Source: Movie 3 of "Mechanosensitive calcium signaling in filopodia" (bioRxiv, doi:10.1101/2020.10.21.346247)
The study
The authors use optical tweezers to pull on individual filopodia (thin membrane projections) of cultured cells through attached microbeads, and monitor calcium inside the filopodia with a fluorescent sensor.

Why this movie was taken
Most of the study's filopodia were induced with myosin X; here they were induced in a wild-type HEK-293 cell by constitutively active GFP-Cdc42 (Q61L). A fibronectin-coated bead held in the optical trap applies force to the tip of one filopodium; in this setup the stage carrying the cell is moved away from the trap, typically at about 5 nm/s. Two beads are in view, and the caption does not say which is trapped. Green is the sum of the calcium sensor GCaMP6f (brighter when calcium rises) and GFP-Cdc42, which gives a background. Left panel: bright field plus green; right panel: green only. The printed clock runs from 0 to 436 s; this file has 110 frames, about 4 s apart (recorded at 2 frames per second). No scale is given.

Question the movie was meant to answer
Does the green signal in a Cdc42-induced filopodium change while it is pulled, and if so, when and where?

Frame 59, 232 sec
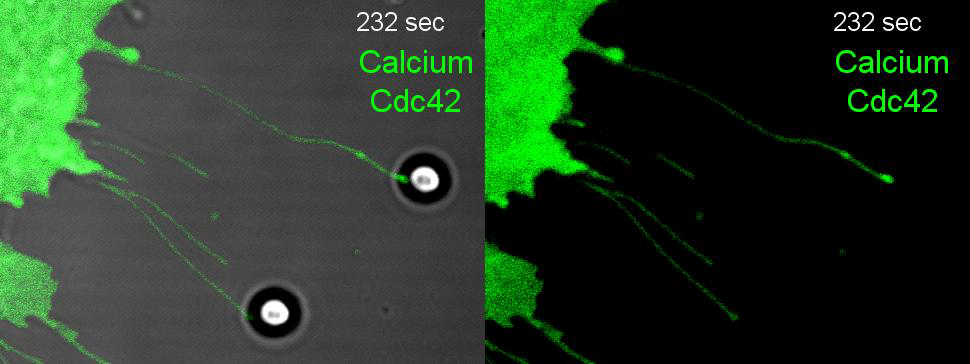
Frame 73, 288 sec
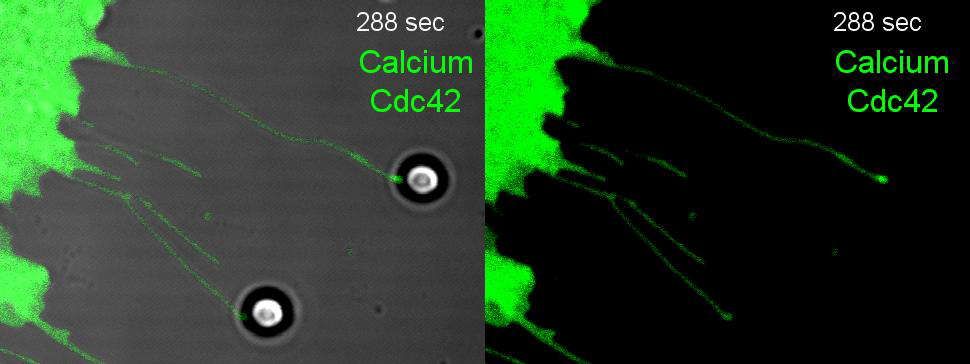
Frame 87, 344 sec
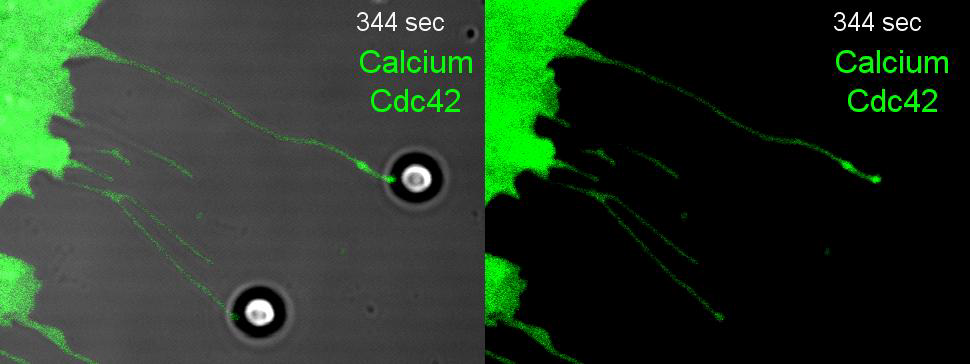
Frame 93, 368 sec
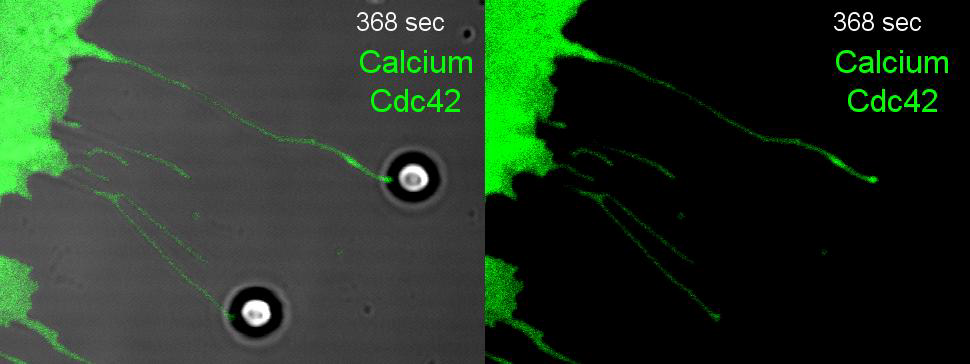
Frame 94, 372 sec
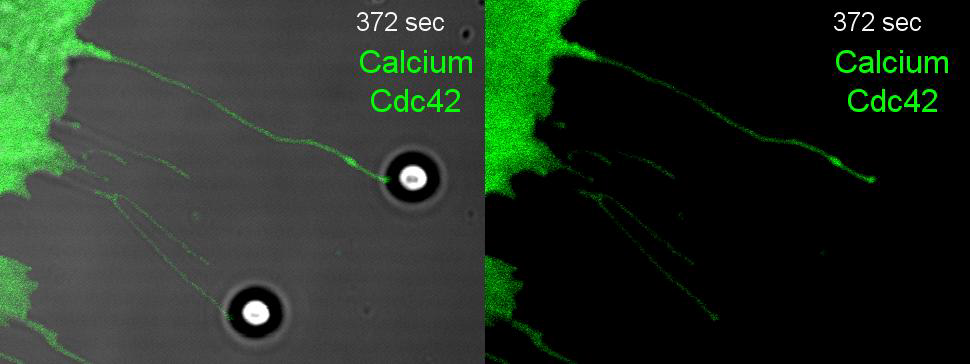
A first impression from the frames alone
Calcium-like flashes start in the loaded distal shaft and reach the part nearer the cell 4-8 s later, past a bend fixed to the coverslip. Seen: in the longer flashes (236-248, 300-312, 336-340 s) the distal shaft brightens first and the proximal half peaks one or two frames later, while the other filopodia stay faint. The bends move with the stage, so only the stretch beyond the last bend lengthens. Inference: signal starting in the loaded stretch continues into a stretch that is probably mechanically shielded. Free diffusion of buffered calcium along a thin tube could give such a delay; so could regenerative entry along the shaft. The fall in height from tip toward root would separate the two. Caution: 4 s sampling resolves the delay with only one or two points, and GFP-Cdc42 shares the channel.

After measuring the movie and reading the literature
Tip-to-root calcium flashes in a pulled filopodium
In this pulled filopodium, 2 of 8 calcium-like flashes peaked later in the half nearer the cell than in the pulled end, in line with the tip-to-cell spread that the source paper already reports for other filopodia.

A filopodium is a thin tube, and calcium let in at its pulled tip could reach the cell by drifting or by being renewed along the way. The first reader noted flashes that begin in the loaded end and peak later nearer the cell, beyond a bend fixed to the glass.

The count limits this first. Of 8 flash groups in frames 55-86, 2 peak later in the proximal half: frames 60-63 by 8 s and 77-79 by 4 s. Frames 85-86, which the first reader also named, share one peak frame, and five groups show no order. The tests that would explain the order cannot be run here: original 2 frames-per-second data, a calcium-insensitive fill, channel block in this filopodium, and tension beyond the bend.

The flashes themselves are real. The upper bead is trapped, two neighbouring filopodia do not flash, and no shaft pixel is saturated. The balance shifts toward the cell in 6 of 7 consecutive frame pairs (permutation p = 0.027, threshold chosen afterwards). The shaft keeps its shape on the coverslip (0.58 px), but my tracker failed at the last bend, and fixed shape does not prove missing tension. After 296 s bead and stage move together, so later flashes occur without further lengthening, as the paper's persistence after release would allow.

Elsewhere, Movie 2B shows the direction in its one event: half-rise moves about 275 px in 1.6 s. In Movie 4, a straight filopodium, 1 of 9 runs has a late far peak. The 4-8 s figure may owe much to sparse sampling.

Mechanism is open. The proximal rise equals or exceeds the distal in 3 of 8 groups, more than my passive tube model gives (0.40), which suggests entry along the shaft. Against that, it is lower in 5 of 8, the Movie 4 ratio is at most 0.33 in 8 of 9 runs, and Movie 2B timing fits distance squared better than distance. Proximal-only flashes at frames 98 and 102 do not fit a simple tip-first rule either.

The paper states that tip-to-body propagation is a general trend in pulled filopodia; its heatmaps show full-length strokes. Tip-first entry is also described in growth-cone filopodia (PMC3907062). The finding is ordinary for this paper; what remains is an unanswered question about how the signal spreads.

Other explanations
1. Passive diffusion from a tip source as the mechanism, 0.4. For: distance-squared timing in Movie 2B (rss 0.046 against 0.284 at 25% rise, 0.273 against 0.529 at 50%); model half-rise at D = 10 um2/s of 1.45 s at 8.5 um against about 1.5 s seen; graded Movie 4 flashes. Against: level height in 3 of 8 groups; the model gave lags of at most 2.1 s, not 4-8 s; at 3.3 um it predicts 0.59 s against about 0.2 s seen.

2. The 4-8 s figure comes from sparse sampling (4 s steps, ~10 s period) of separate flashes, 0.4; compatible with the best explanation. For: 2 of 8 delayed; Movie 2B takes 1.6 s. Against: one Movie 4 event shows 4 s at 2 s steps.

3. Signal entering from the cell body, 0.1 for frames 55-86. For: frames 98 and 102. Against: distal peak first in 60-63 and 77-79; no matching jump in the cell trace.

4. Focus, laser or contrast artefact, under 0.03: neighbours do not flash. Frames 46-47 and 94 dim across objects; frame 40 dims in the shaft.

5. Moving bulge or GFP-Cdc42 redistribution, 0.07: a bulge moves near the tip and no fill marker exists. Against: one-frame reversible flashes along about 200 px.

6. Spread through a mechanically shielded stretch: untested. Fixed shape does not prove zero tension, and the Movie 4 event had no bend.

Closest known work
Source preprint 10.1101/2020.10.21.346247 (opened in passages): the nearest. Same tip-to-body propagation in pulled filopodia, including the bent one of Movie 2B. Left as new: only the per-flash order and height counts in Movie 3 and a rough front law from Movie 2B.

PMC3907062 (opened in passages): growth-cone filopodia; calcium entry starts largely at the tip, with tip-to-base kymographs; no pulling, different channels (STIM1/TRPC1).

PMC5146291 and PMC5960674 (not opened; search openings only): L-type channels at filopodia, and optical-trap-evoked calcium in neuroblastoma cells.

No paper on calcium fronts crossing adhered bends appeared in six title-and-abstract searches; that is weak evidence of absence.

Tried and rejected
Distal-to-proximal lag correlation over frames 46-70 peaks at two frames (0.68), but over 46-90 at zero (0.60): the long lag rests on few events. Frames 85-86 as a late proximal peak: rejected. Late proximal flashes as reverse waves: not claimed, since a passed tip-first wave would look the same. 'Height does not fall toward the root' as a general statement: withdrawn, true in 3 of 8. Diffusion constant from Movie 2B (x2/t 53-67 um2/s, scale of about 0.033 um/px estimated from Fig 1D): not used as proof. Last-bend tracker: failed. The passive cable is my own model with guessed length, uniform tube and no sensor saturation.

